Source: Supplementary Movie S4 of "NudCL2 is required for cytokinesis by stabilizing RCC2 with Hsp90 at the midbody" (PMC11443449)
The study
The authors use CRISPR/Cas9 to knock out NudCL2, a co-chaperone of Hsp90, in human HEK-293 cells, and compare the knockout lines (KO-1, KO-2) with wild-type cells during cell division.

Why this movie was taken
It is one of six live recordings (Movies S1-S6) comparing control and NudCL2 knockout cells going through division. No individual caption is available, so it is unsure which genotype is shown here; the file order suggests, but does not establish, wild type. Single view: differential interference contrast (grey) shows cell outlines; blue is DNA, according to the methods stained with Hoechst 33342. Spinning-disk microscope, 40x objective, 37°C, z-series every 5 min. About 33 frames; the clock (hours:min) reads 02:35 in the last frame and is not visible in the first. In the related figure, time zero is the first frame in which separating sister chromatids are seen. The last frame has black borders that are not part of the specimen. No scale bar is visible in the supplied frames.

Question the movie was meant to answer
How does the filmed cell proceed through division, and what is its state at the end?

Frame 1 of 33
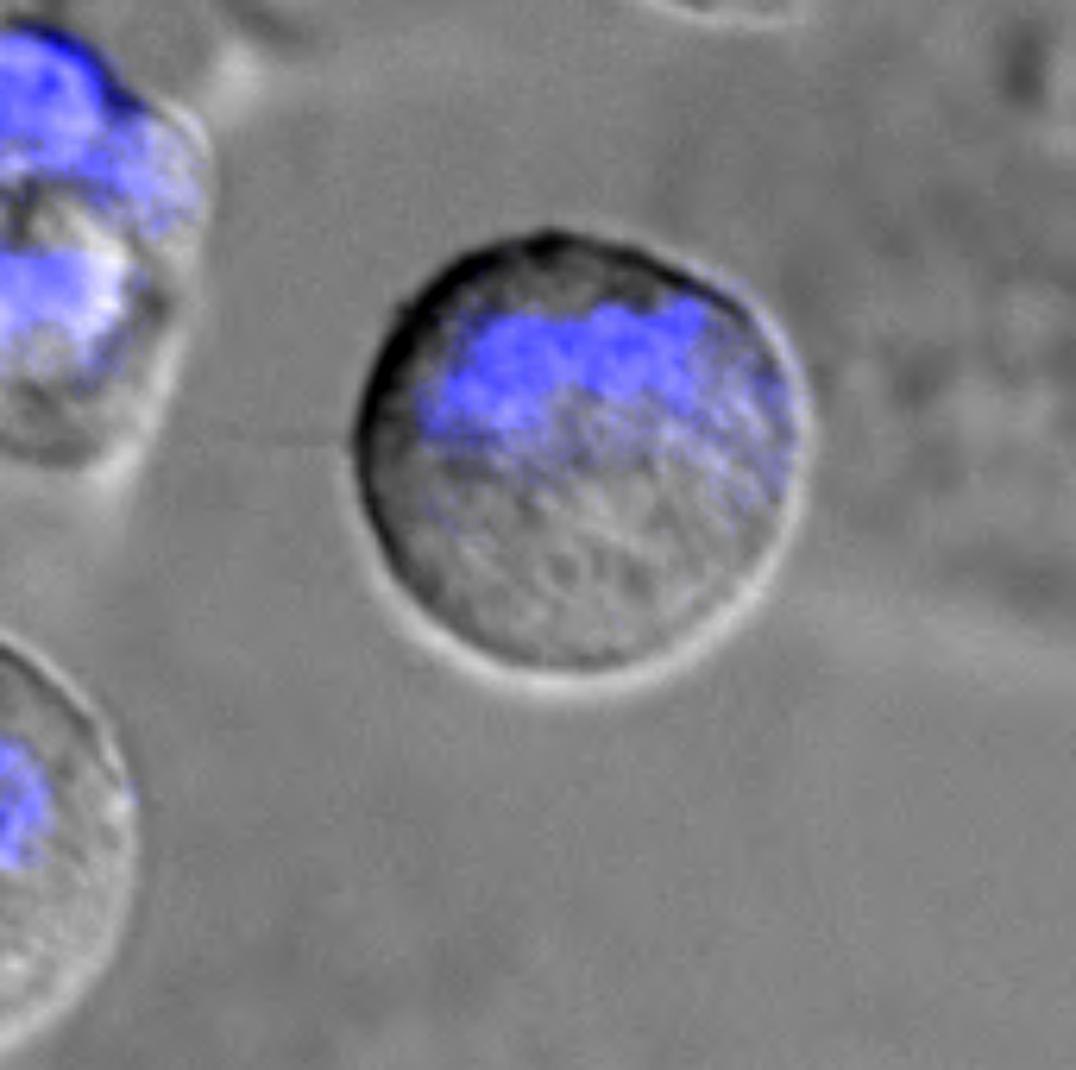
This human HEK-293 cell is in mitosis, most likely late prometaphase or metaphase. It has rounded into a near-perfect sphere, as animal cells do when cortical actomyosin tension and osmotic pressure rise on mitotic entry. Its Hoechst-stained DNA is gathered into a dense, ragged band with no smooth nuclear outline, so the chromosomes are condensed and probably held by a spindle that is not labelled here. The band lies well off centre, toward one side of the cell. That could reflect an eccentric or tilted spindle, or incomplete alignment; the weak, diffuse signal beside it may be out-of-focus chromatin, so I would not call it misaligned chromosomes.

Normally, once all kinetochores are attached, the checkpoint releases APC/C, cohesin is cleaved and the sister chromatids move to opposite poles. RhoA then drives an actomyosin ring between them, and the remaining midbody bridge is cut by ESCRT-III during abscission.

The experiment asks whether division needs NudCL2, which works with Hsp90 to stabilise client proteins; earlier work links it to LIS1 and cohesin. Its loss could therefore affect segregation, furrowing or the final separation. No separated sister chromatids or furrow are visible yet, and this cell's genotype is not established.

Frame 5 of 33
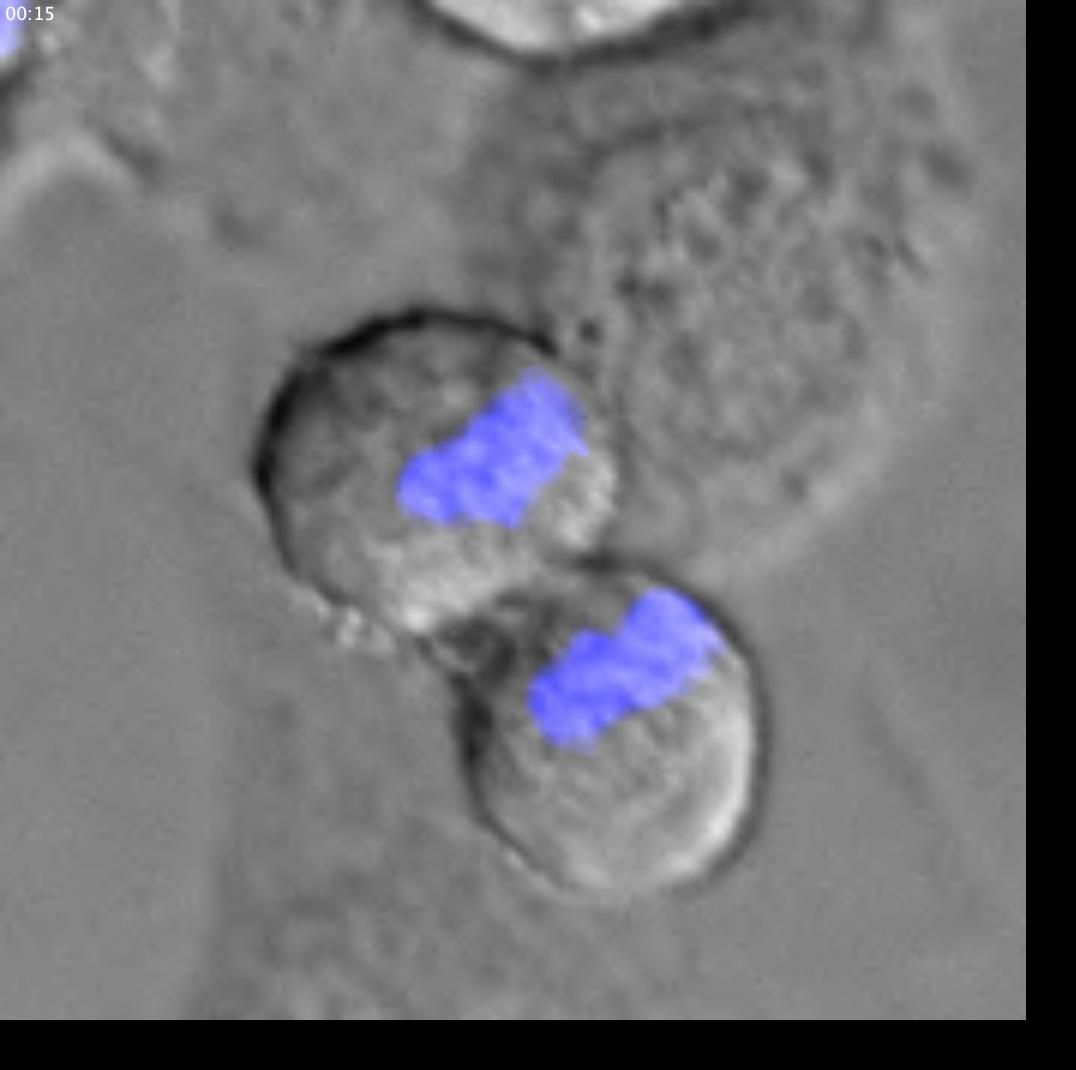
The cell has segregated its chromosomes and almost finished furrowing, the furrow within 5 minutes of the first anaphase frame. At 00:00 two matched, parallel chromatin plates already lie apart in an elongated cell, so cohesin had been cleaved and the bulk of the sister chromatids had parted. No Hoechst-stained strand or laggard shows between the plates, but that is weak evidence: the display is cut so high that the interphase neighbour's whole nucleus is invisible, and a thin bridge dimmer than that would be hidden too. The tidy plates make gross misalignment in the first frame less likely, although its missing clock leaves the gap before anaphase unknown.

By 00:05 a deep furrow pinches the cell to a narrow neck, as expected of a RhoA-driven actomyosin ring. Blebs at the poles are probably pressure vents for the contracting cortex; they subside by 00:10 as the daughters round up.

The lower daughter's chromatin first sits against the furrow, then moves inward. Both masses tilt and look slightly broader at 00:15, perhaps from early decondensation, but remain compact, without clear round nuclei. The daughters still touch; a midbody bridge probably joins them, and abscission cannot be judged yet.

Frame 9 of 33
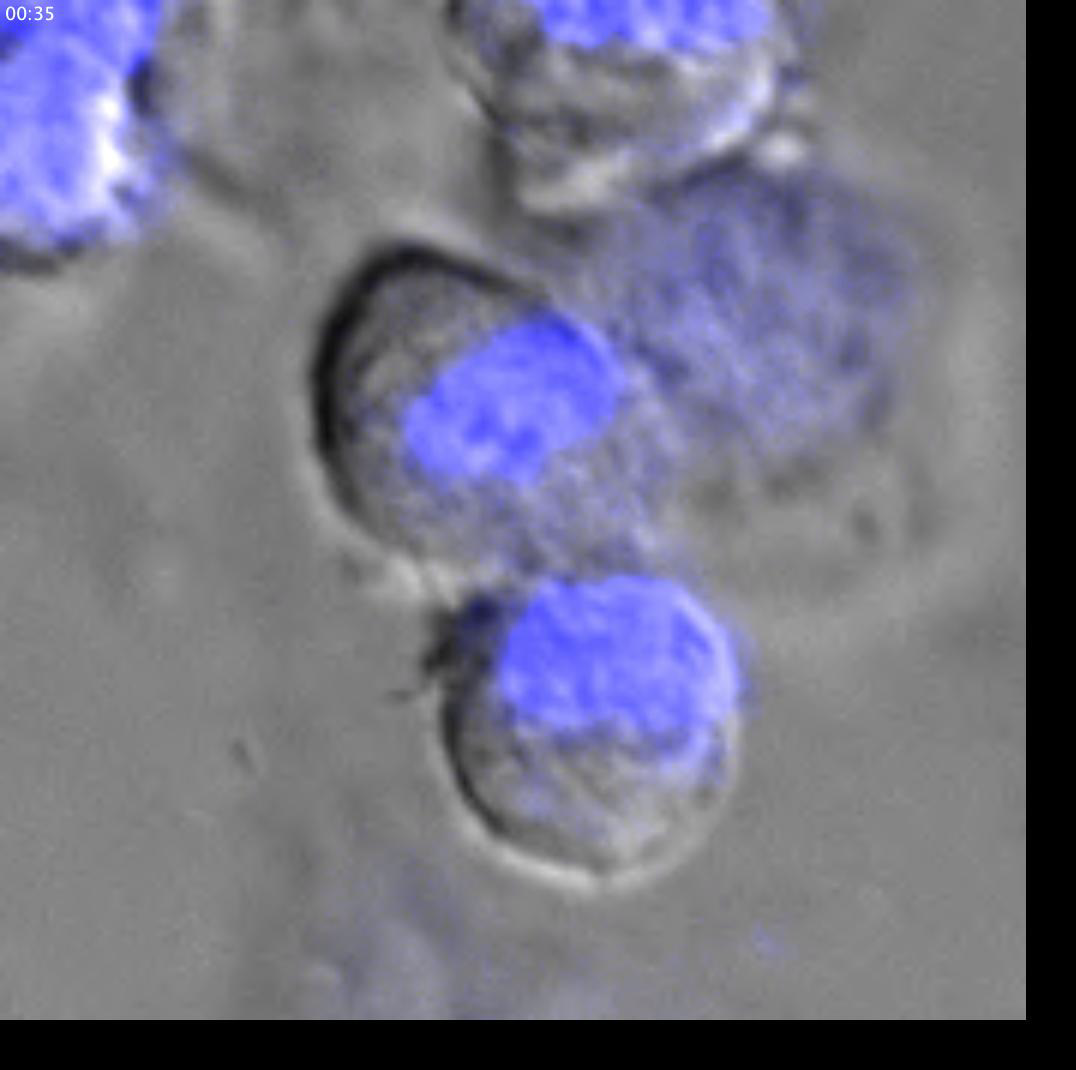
The daughters are moving from telophase toward interphase, as their chromosome masses probably begin to loosen and become enclosed in new nuclear envelopes. Little changes by 00:20, but from 00:25 the Hoechst-stained plates thicken. By 00:35 the upper mass is a smoother oval and the lower one is broader and blockier. As mitotic phosphorylation is reversed, condensin typically loses its grip, chromatin expands, and membrane and pores reassemble around it; none of these is labelled here. The Hoechst display also becomes more sensitive at 00:25, revealing an interphase neighbour's nucleus. The masses gain about two thirds in apparent area in that one frame, so most of that jump is not biological; the rounder outlines are better evidence of loosening than the size.

Haze between the daughters appears with that same change and forms no discrete strand, so it is not evidence of a chromatin bridge. The upper daughter loses its sharp edge beside the neighbour, perhaps starting to respread, while the lower stays round. The daughters remain closely apposed, leaving abscission unresolved.

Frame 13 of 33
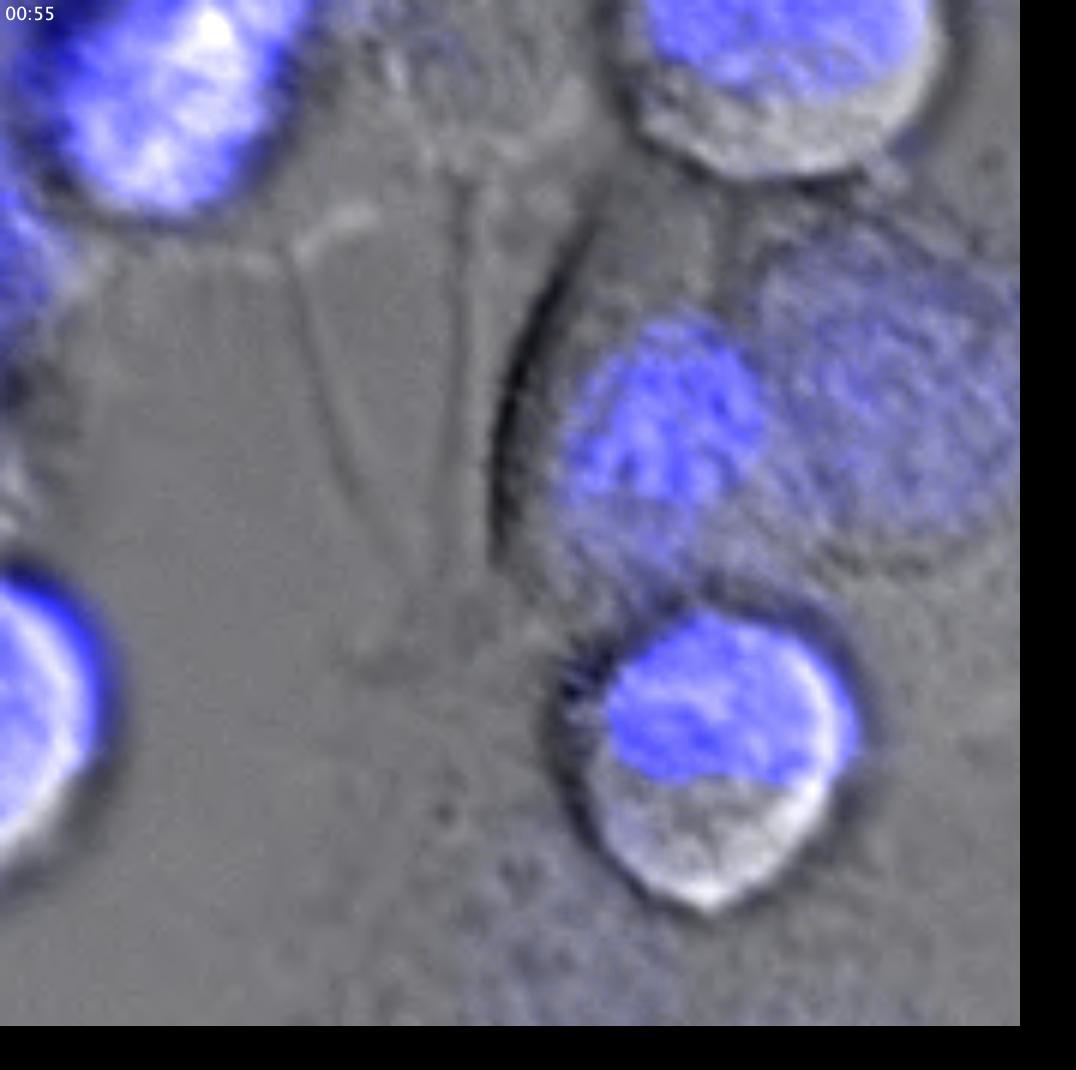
The two daughters re-adhere at different rates: the upper one is spreading, while the lower stays rounded. The upper daughter's dome is drawn to a blunt tip around 00:40, flattens by 00:50, and by 00:55 has become a long, low margin, strengthening the earlier hint of respreading. Cortical tension is probably falling as integrin adhesions rebuild. Their nuclei differ less than their shapes: until 00:50 the two Hoechst-stained masses have nearly the same area and brightness, so nothing yet shows that one has left mitosis before the other. At 00:55 the upper one is a rounder, mottled, softer-edged oval, consistent with a decondensing nucleus in a flatter cell. The lower one forms a cap in the half facing its sister, and from about 00:50 its far side is hollowed, which could be a curved reforming nucleus or simply the way a tall, rounded cell projects. Fine projections on the lower daughter's flank may be retraction fibres or filopodia. Its delay could reflect local contact with the surface or neighbours, and does not by itself indicate a NudCL2 defect.

The plane and field shift at 00:55, so the long thin lines beside the upper daughter probably come into focus rather than grow; they do not join the sisters, so they are not an obvious midbody bridge. The daughters still touch, leaving abscission unresolved, and no discrete DNA strand connects them.

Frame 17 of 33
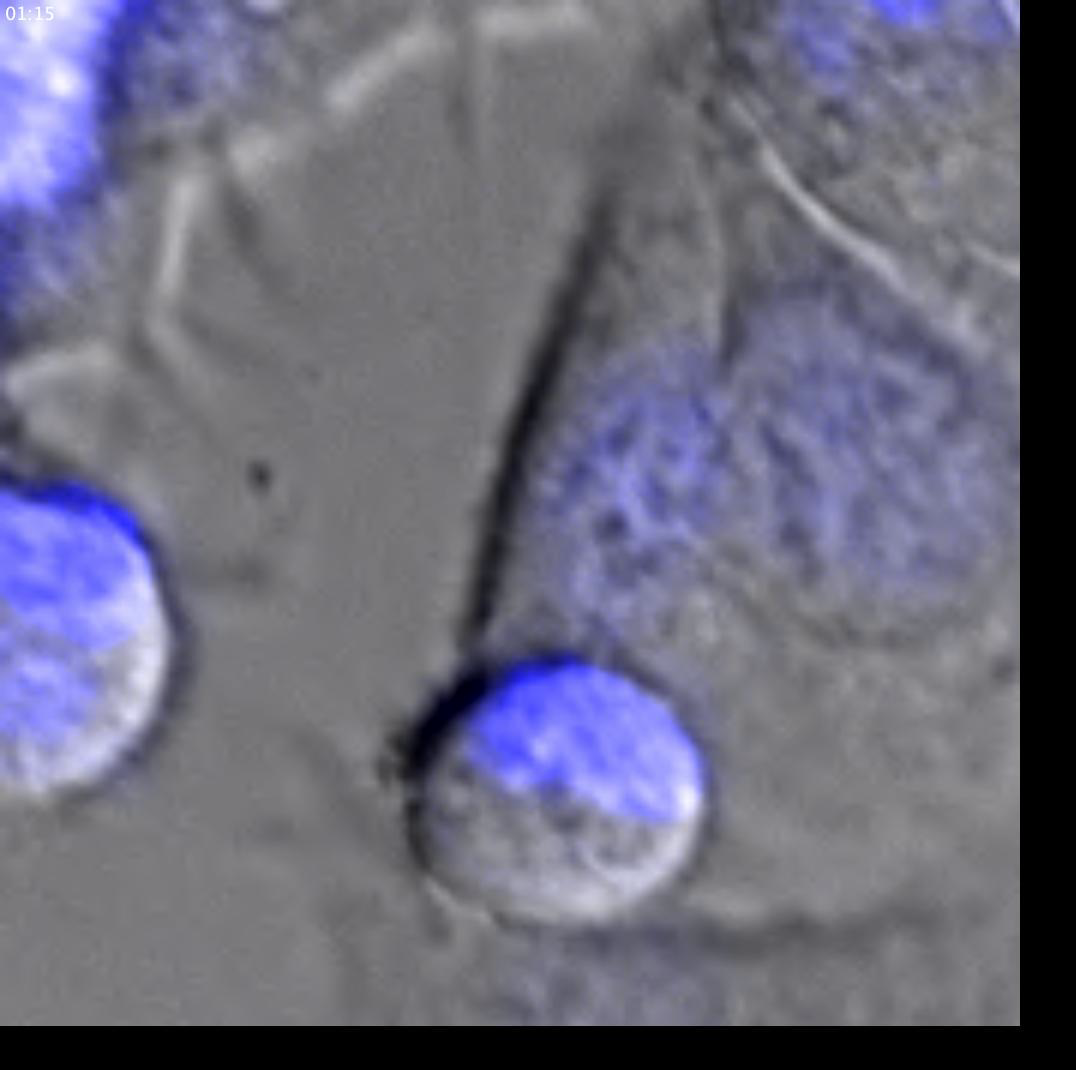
The upper daughter spreads further while its sister stays rounded, so the gap between them in re-adhesion has widened. The upper daughter's free margin lengthens and straightens from 00:55 to 01:15, consistent with continued spreading under tension. Its Hoechst-stained DNA becomes a broad, paler, mottled nucleus, which could mean decondensation and nuclear growth. Much of the paling is not biological, however: the interphase neighbour's nucleus dims with it, by more than a third, while the tall lower daughter stays bright, as expected if the focal plane rises above the flatter cells. The upper nucleus does lose ground relative to the neighbour, from nearly twice its brightness to about 1.4 times, so some real dilution of its chromatin is plausible. The dark gaps in it are too faint here to call nucleoli.

The lower daughter keeps a bright cap of chromatin facing its sister, partly because a tall, rounded cell stacks more DNA in depth. It shifts toward the open space, where its fine projections persist, and is slightly oval by 01:15, perhaps beginning to adhere. A small peak pointing at the sister at 01:00–01:05 smooths away; it could mark the bridge attachment, but its loss does not show abscission.

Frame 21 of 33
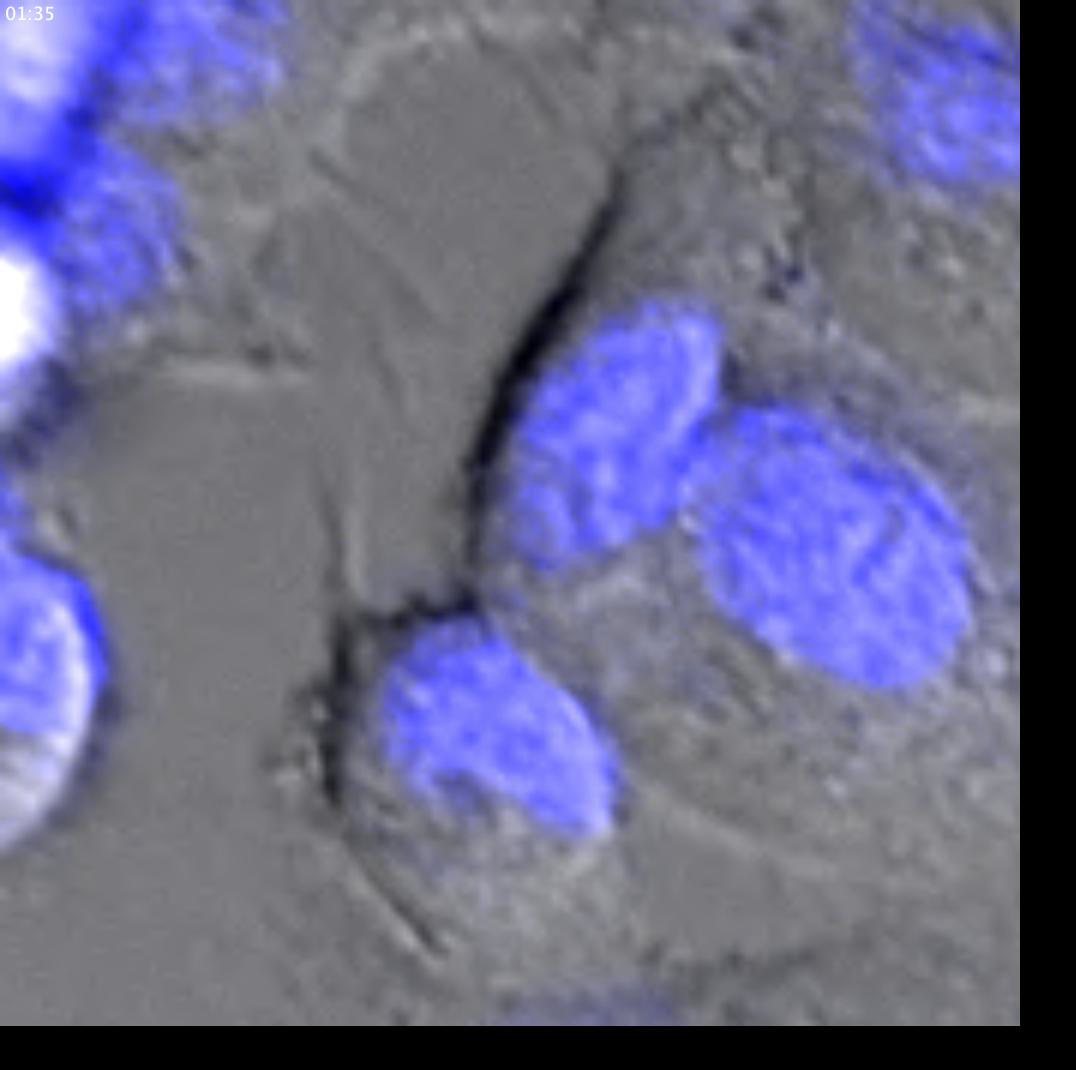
The lower daughter has now begun to flatten and re-adhere, following its sister after a delay of at least half an hour. It is still round at 01:20, puts out a thin skirt on its far side at 01:25, and by 01:35 has lost its bright spherical rim and gained corners and straight edges. Cortical tension is probably giving way to Rac-driven protrusion and new adhesions, and the fine projections toward open space may guide it. This recovery favours a temporary delay over a lasting defect.

Its Hoechst-stained mass becomes a smoother nucleus that keeps the hollow facing away from the sister. The hollow was already there while the cell was round, about 45 minutes ago, and survives the flattening, which makes a purely projected shape less likely. After anaphase that side faces the old spindle pole, so the centrosome could sit there, but it is not labelled.

The upper daughter's nucleus and the interphase neighbour's brighten together and end equally bright, so this reflects focus or display and not recondensation. The daughters still meet at a corner, with no DNA strand visible, and abscission remains unresolved.

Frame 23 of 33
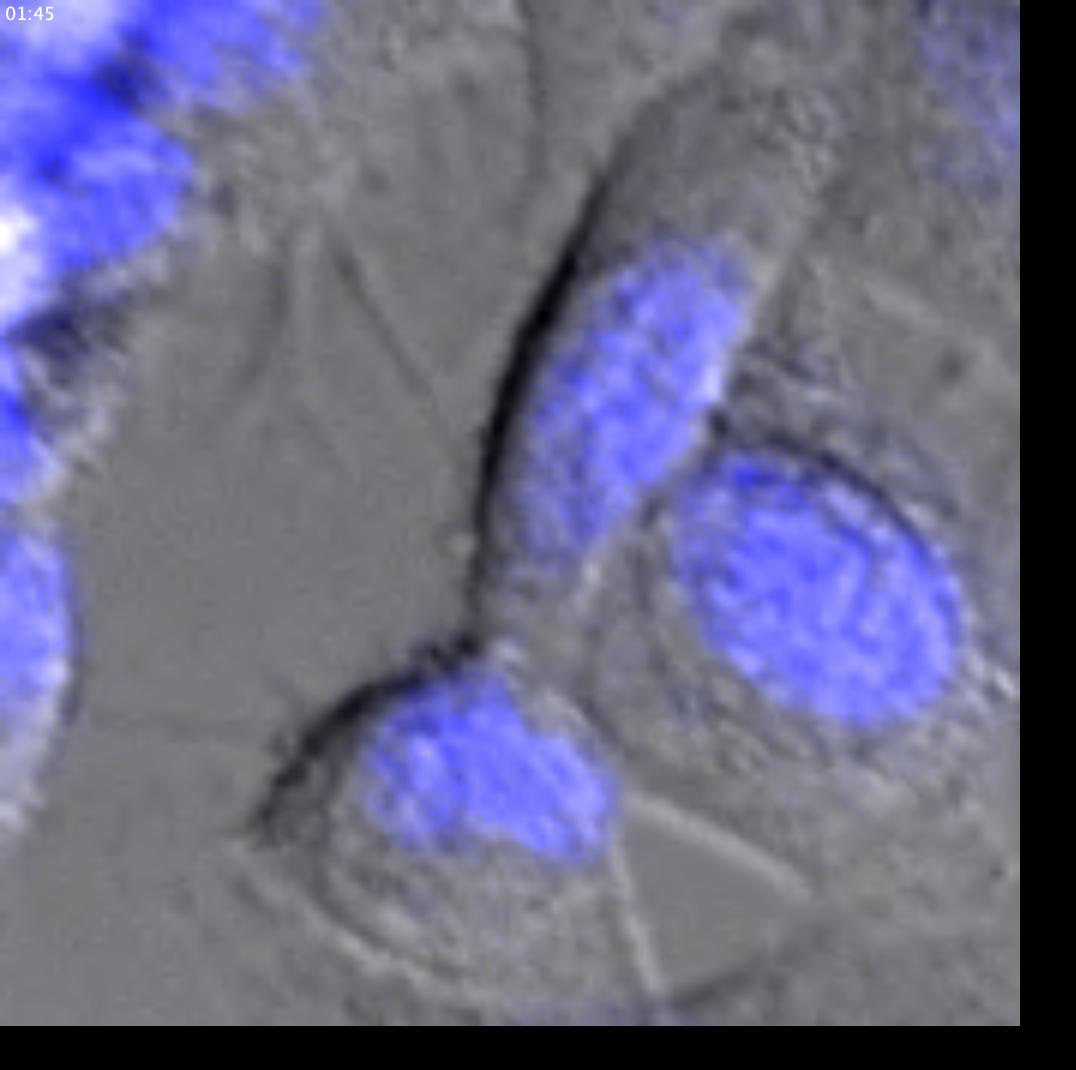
The two daughters begin to pull apart as both build interphase shapes under tension. Their nuclei had kept a steady distance from 01:20 to 01:35, but by 01:45 they are nearly 30% further apart, most of it gained by 01:40. The upper daughter draws out into a narrow spindle, while the lower one spreads into a fan. The upper nucleus lengthens along the cell axis, from about 1.6 to 2.1 times as long as wide, as expected when actin bundles along the sides squeeze a soft, newly formed nucleus; neither actin nor lamina is labelled. Its paler end toward the sister may be thinner or slightly out of focus. A clear flank now separates it from the interphase neighbour, so its earlier merged edge was probably overlap or focus, not broad spreading.

The lower daughter pulls its corners into one taut edge, ending in a ruffled tip toward open space, which suggests anchorage there. Its nucleus stays hollowed on the side away from the sister.

The upper daughter tapers to a small knot where it meets its sister. A midbody could sit there, or this may be simple adhesion; abscission remains unresolved, with no DNA strand visible.

